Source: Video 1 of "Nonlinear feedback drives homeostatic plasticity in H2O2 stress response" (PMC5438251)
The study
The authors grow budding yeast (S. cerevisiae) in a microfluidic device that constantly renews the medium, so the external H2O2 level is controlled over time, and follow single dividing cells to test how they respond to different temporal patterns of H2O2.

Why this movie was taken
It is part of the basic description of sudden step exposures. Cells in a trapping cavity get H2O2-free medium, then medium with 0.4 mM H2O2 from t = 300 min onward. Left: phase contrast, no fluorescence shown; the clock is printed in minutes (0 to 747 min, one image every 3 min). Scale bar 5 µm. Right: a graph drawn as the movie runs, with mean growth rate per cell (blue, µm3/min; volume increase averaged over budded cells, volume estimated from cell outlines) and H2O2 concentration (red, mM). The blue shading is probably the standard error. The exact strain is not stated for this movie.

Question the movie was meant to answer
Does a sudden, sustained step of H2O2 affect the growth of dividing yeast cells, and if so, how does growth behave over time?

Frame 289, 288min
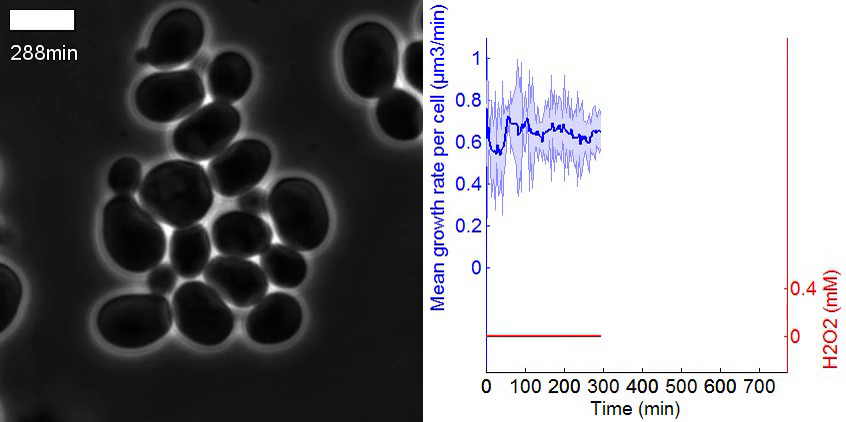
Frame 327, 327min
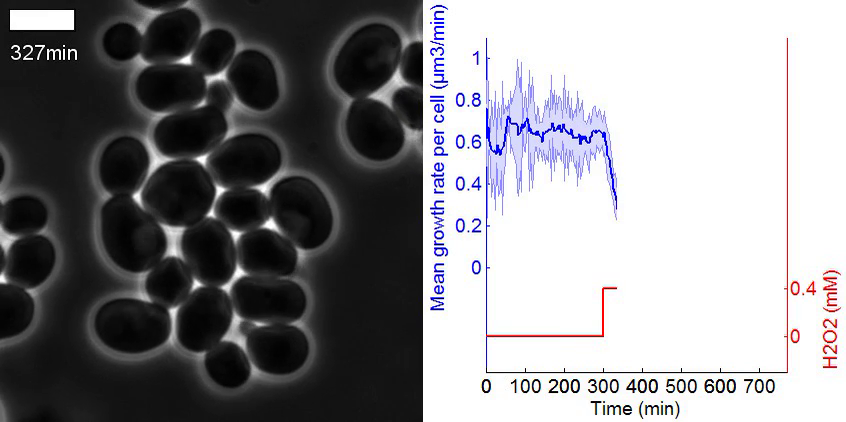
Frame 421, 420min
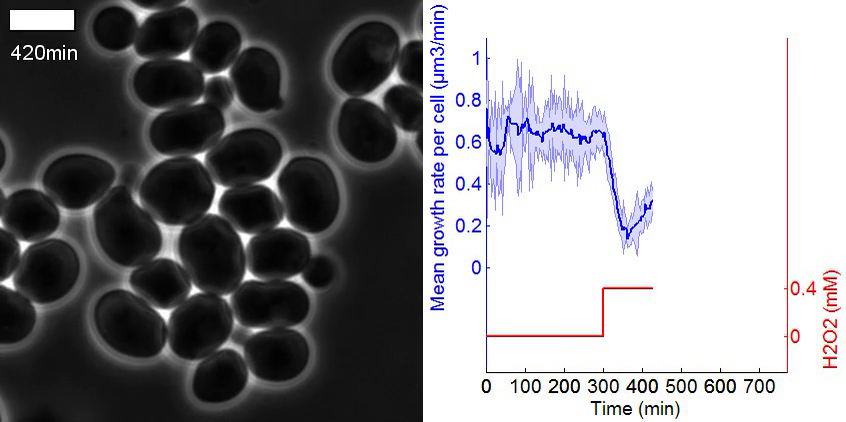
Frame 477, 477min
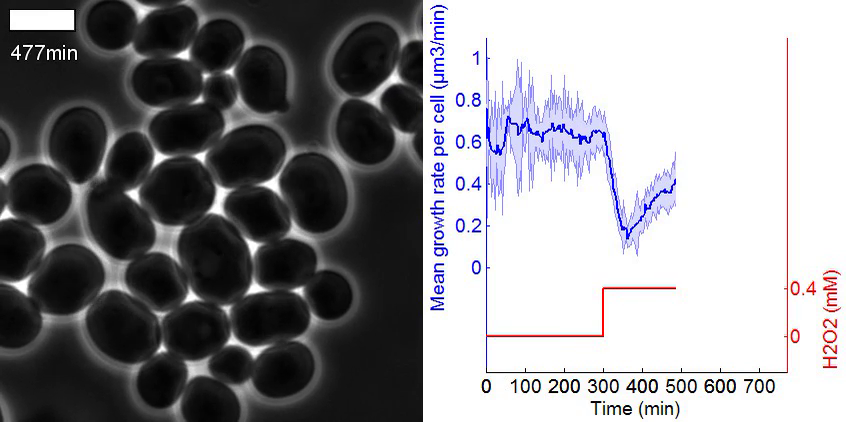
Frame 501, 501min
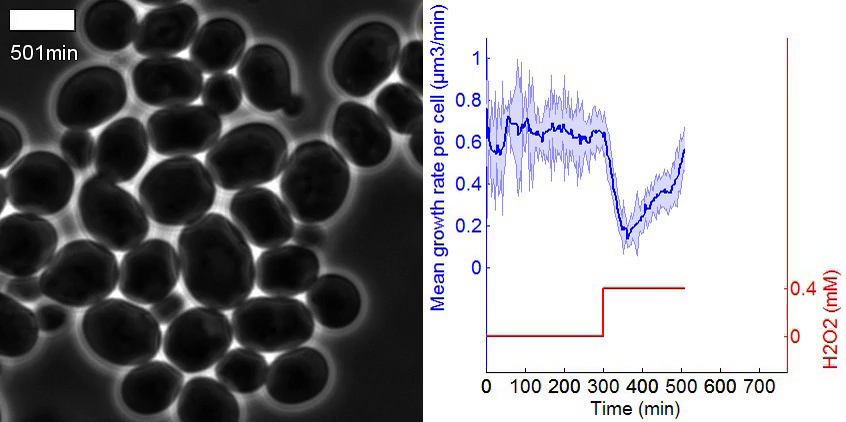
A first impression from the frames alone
One cell recovers growth but not a normal cell cycle: giant mother, elongated bud and persistent broad neck. The cell enlarges about threefold from 350 min before budding near 579 min. Its narrow bud stays joined through a neck about 2 µm wide at 747 min, nearly 170 min later, whereas other pairs separate in 70-80 min. Growth and division recovery are thus uncoupled in this cell. An elongated bud with prolonged attachment fits a morphogenesis or DNA damage checkpoint, septin failure or polyploidy, but none is measured.

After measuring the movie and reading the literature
Peroxide-stressed yeast grows giant, then stalls while budding
One yeast cell that was still a small bud when peroxide arrived tripled its outline area without making a bud of its own, then made one long bud that had not visibly come off about 165 minutes later, which resembles the prolonged cell cycle arrest the paper already describes.

This is one real, unusually large cell, and it fits a class the paper already defines. What would separate the possible causes could not be tested: Video 1 has no nuclear, damage, septin or wall marker.

What is seen. The future giant is a small bud at about 263-270 min, half an hour before peroxide. Its outline grows from 13 to 39 µm2 by 580 min; estimated volume rises threefold after 350 min, as the first reader said, although the shallow trap makes volume unreliable. No bud of its own is visible until about 580-590 min. It then makes one bud that reaches 8.4 by 4.9 µm and stops lengthening by about 735 min. At 747 min the two are still in contact and there is no new bud. Its own mother was not identified, so whether it was a free cell or a still-attached arrested bud while growing is open.

What counts against the first reader. The neck is broader than four of five comparison series, but the fifth is just as broad, and the value depends on threshold. A pale band crosses the bud base, so completed division is not excluded. The 70-80 min comparison could not be checked. Bud elongation is moderate. Only one cell in the field is a conspicuous giant.

Other movies. In Video 4 one bud present at peroxide onset becomes a giant, buds late, and its bud enlarges too. The elongated, persistent bud was clearly repeated in 0 of 2 movies. In Video 2 some nuclei pull into one partner, and three large cells lack a nuclear outline late on; my intensity sums cannot prove absence, and some nuclei were misplaced before peroxide.

Explanation. The paper reports prolonged cell cycle arrest with continued growth, common at 0.4 mM, with Rnr3 induction and Ddc2 foci, and its pedigree shows a bud becoming a giant. Uncoupling of growth from division is therefore published. Checkpoint arrest is the likely cause here (about 70%), by membership of that class rather than measurement. Large size may add to the slow second cycle (PMC6386581), and crowding probably helped shape the bud. Septin failure is not needed.

What is left as new is small: the shape of one bud. Nuclear missegregation, known in ageing mothers under checkpoint activation (PMC6850777), is the more interesting lead, but for this cell it is speculation. It needs counting in nuclear-marker movies with a peroxide-free control.

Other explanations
(a) Nuclear missegregation leaving extra or no DNA (about 15%, may coexist with checkpoint arrest). FOR: in Video 2 nuclei pull into one partner and three large cells (23, 25, 26 µm2) have no nuclear outline at frame 599. AGAINST: the red sums in a check often exclude the outlined nucleus, so they cannot prove absence, and the overlay is a display image at one focus; some nuclei were already misplaced at 280-300 min; no nucleus is marked in Video 1; forming a large bud suggests a nucleus.
(b) Crowding shapes the bud (about 40% as contributor). FOR: it grew up a gap and its tip slowed. AGAINST: cannot explain 280 min without budding.
(c) Septin or cytokinesis failure, or Swe1-driven elongation (about 10%). FOR: broad join. AGAINST: one ordinary pair measures the same; length/width only 1.7; untested.
(d) Division already complete, daughter still touching (about 25% by 747). FOR: pale band, curved bud base, growth plateau. AGAINST: continuous grey bridge.
(e) Focus or splicing artefact (<3%): consistent outline for over 400 min.

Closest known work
PMC5438251 (source, opened): nearest. Same device, dose and phenotype of growth without normal division. Left over: only the shape of this bud and its long contact, N = 1 and partly optical.
PMC6386581 (opened): oversized yeast cycle slowly, partly through RAD9 and MAD2; size there came from cdc28 arrest.
PMC6850777 (opened): checkpoint activation in ageing mothers sends the genome to one partner, arrest for minutes to hours, neck kept until correction; rare in young cells; not peroxide.
PMC4558037 (opened at passages): Swe1 contributes to blocking segregation under genotoxic stress; no peroxide giants in the passages read.
Abstract only: PMC11630823 (long arrest from one break), PMC3184947 and PMC4671653 (septin defects, elongated buds).

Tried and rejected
Watershed areas underestimate cells through halos; used only to compare cells within a frame. Horizontal neck chords (2.1-2.8 µm) overestimated a tilted join. Automatic bud area failed. Early width readings in a check discarded. Red sums as proof of cells without nuclei: withdrawn, since outlined nuclei were often counted separately. Broad neck as evidence of septin failure: rejected because pair D measures the same.

